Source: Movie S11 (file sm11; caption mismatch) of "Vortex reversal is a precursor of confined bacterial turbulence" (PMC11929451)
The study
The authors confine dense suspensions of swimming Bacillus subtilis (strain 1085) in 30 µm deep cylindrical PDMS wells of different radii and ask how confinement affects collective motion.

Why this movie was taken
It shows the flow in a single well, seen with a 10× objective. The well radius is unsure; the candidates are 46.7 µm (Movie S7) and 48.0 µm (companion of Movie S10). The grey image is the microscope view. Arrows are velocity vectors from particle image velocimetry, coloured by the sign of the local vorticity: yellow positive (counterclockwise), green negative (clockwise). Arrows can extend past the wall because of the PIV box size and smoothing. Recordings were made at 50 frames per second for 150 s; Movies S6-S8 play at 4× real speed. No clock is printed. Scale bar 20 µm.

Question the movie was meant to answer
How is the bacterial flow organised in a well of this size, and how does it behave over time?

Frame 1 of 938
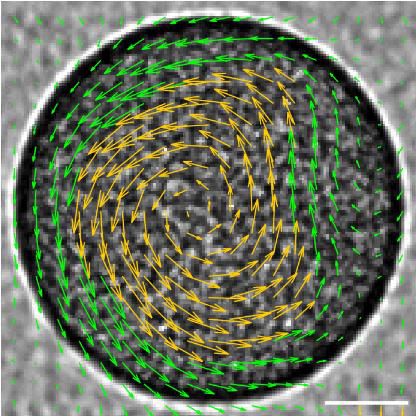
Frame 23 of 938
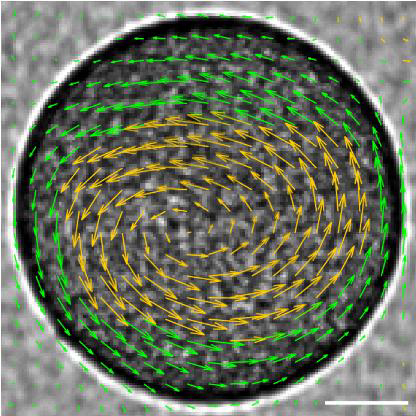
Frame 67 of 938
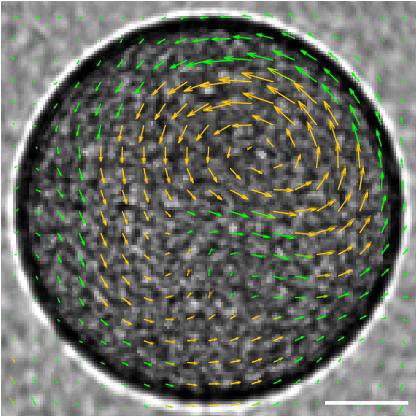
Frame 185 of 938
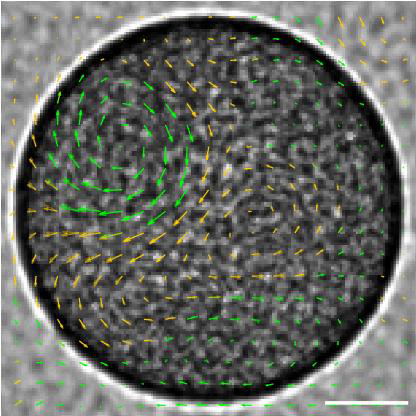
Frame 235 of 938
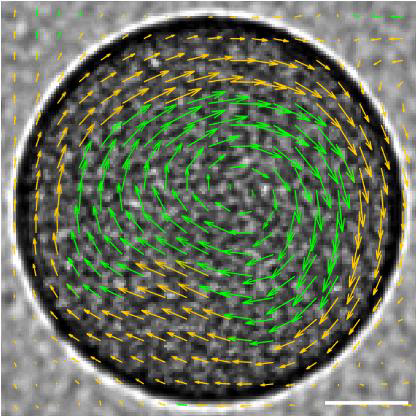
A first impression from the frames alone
One vortex that reverses in both directions, at irregular intervals, with very brief and very long spells. The frames show counterclockwise order (1, 54, 455-583, 642-669) and clockwise order (214-375, 696-749, 799-937) in the same well. By the notes, net circulation changes sign near 22, 28, 32, 64, 108, 123 and 126 s, plus one flip of about a second near 100 s. Spells of about 3 s sit beside spells of 30 s or more. Small circular wells are known to hold a lasting vortex, so sustained switching at this size suggests a state between steady rotation and turbulence. Inference: the intervals look more like noisy switching, or a noisy oscillator close to its onset, than a clean period. Short flips may be failed reversals of a different kind from long ones.

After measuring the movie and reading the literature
Bacterial vortex reverses direction, already plotted in paper
In this one well the bacterial whirlpool changes direction several times, exactly as the paper already plots; the strong reversals (3 in this one recording) are about 43 seconds apart, and the brief flips look like small fluctuations while the whirlpool is weak.

The decisive test for period against random switching, many wells or a longer record, could not be run. What follows is one well for 150 s.

The reversals are real. Reading the printed arrows in 469 frames gives 13 zero crossings, which include all seven reversals in the notes. The same method finds 0 sign changes in the 44.6 um control and 47 in a larger well. The radius is about 46.8 um and the trace matches the paper's Fig. 1F spell for spell: this is Movie S7.

The wording needs repair. The vortex does not stay single while it turns round. In all seven crossing windows measured, arrow energy falls to about a third of the plateau or less and the axisymmetric share drops from over half to 12-20%. Vortices of both signs are visible at the two crossings viewed closely.

The interpretation is half right. A state between steady rotation and turbulence is the paper's own thesis. The choice between a noisy oscillator and noisy switching leans to the oscillator. Three reversals survive a threshold of 30-45% of maximum spin, 40-45 s apart, though higher thresholds make the gaps uneven. The autocorrelation swings to -0.74 at 46 s and 0.80 at 84.5 s, as in Fig. S4. Linear noise matched that swing in under 0.5% of runs, explicit two-state switching in 0.15-2.2%.

Several results speak against certainty. Two-state switching reproduces the spell statistics as well as the slow cycle does, and the slow-cycle model predicts a somewhat larger spread of spells than seen. The spectral peak is marginal. The record spans 1.7 cycles in a well picked from 119. The plateau share of the two-vortex mode is only 4-6%, while the theory keeps that mode large through most of its cycle, so the mechanism is untested here. I hold the slow cycle at 65%.

Brief flips need no class of their own: about four events, occurring when circulation is near zero, with energy and mode shares that overlap those of full crossings. So few cannot prove a class absent.

The observation, brief spells included, is plotted in the source paper. It does not analyse spell lengths in what I read and leaves noise for later. Coupled B. subtilis vortices between pillars were already shown to flip as a Poisson process with short and long persistence times. Nothing in the observation is new.

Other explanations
1. Memoryless switching with noise: about 30%. Run as an explicit two-state model with mean dwell 15-60 s. It fits all spell statistics in several settings; it fails on the autocorrelation swing (0.15-2.2% of runs; both extremes together 0-0.8%). Well selection makes these odds flattering. A linear AR(1) version fits worse: 14-51 crossings and CV 1.27-2.39.
2. Brief flips as a distinct class of failed reversal: about 5%. About 4 events in 1 well. Three of them have energy 122-152 and n=1 share 0.24-0.26, like the full crossing at 22 s (139, 0.26); but the full crossings at 64 and 108 s are higher (188-217, 0.35), and the touch at 41 s is higher still (241, 0.35). So the measure varies, but does not split brief from full. Both noise models make brief spells without a special class.
3. Artefact of PIV, colouring or splicing: rejected. 0 reversals in the control by the same method; frame differences even, 25.4-30.6 grey levels; trace matches Fig. 1F.
4. Drift or loss of activity: about 3%. Plateau spin about 20 at the start, 20 at 85-93 s and 17.6 at 130-140 s.

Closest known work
PMC11929451 (source, opened): same well, same trace, same placing of reversal between steady vortex and turbulence; calls the reversals periodic with strong fluctuations. PMC6203773 (opened by passages): B. subtilis vortices in a pillar lattice flip spin, with exponential (Poisson) persistence, short (about 0.2 s) and long (about 40 s) persistence times, and a Kramers escape model. Same: brief flips beside long spells. Differs: coupled vortices, the short time belonging to orientations unfavoured by neighbours, not one isolated well. Left as new: nothing in the observation; only the reanalysis (threshold dependence, surrogates), on one well. Not opened, opening only: PMC12708656. Viscoelastic and density-gradient reversals are cited by the source and were not read.

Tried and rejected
AR(1) surrogates, explicit two-state switching with noise, sinusoid plus noise, threshold sweep, mode shares at brief and full crossings, splice check. First automatic scale-bar reading was wrong (157 px) and was re-measured as 83 px. File numbering is shuffled: sm06 and sm09 are simulations, so the attempt to measure a second reversing well failed.

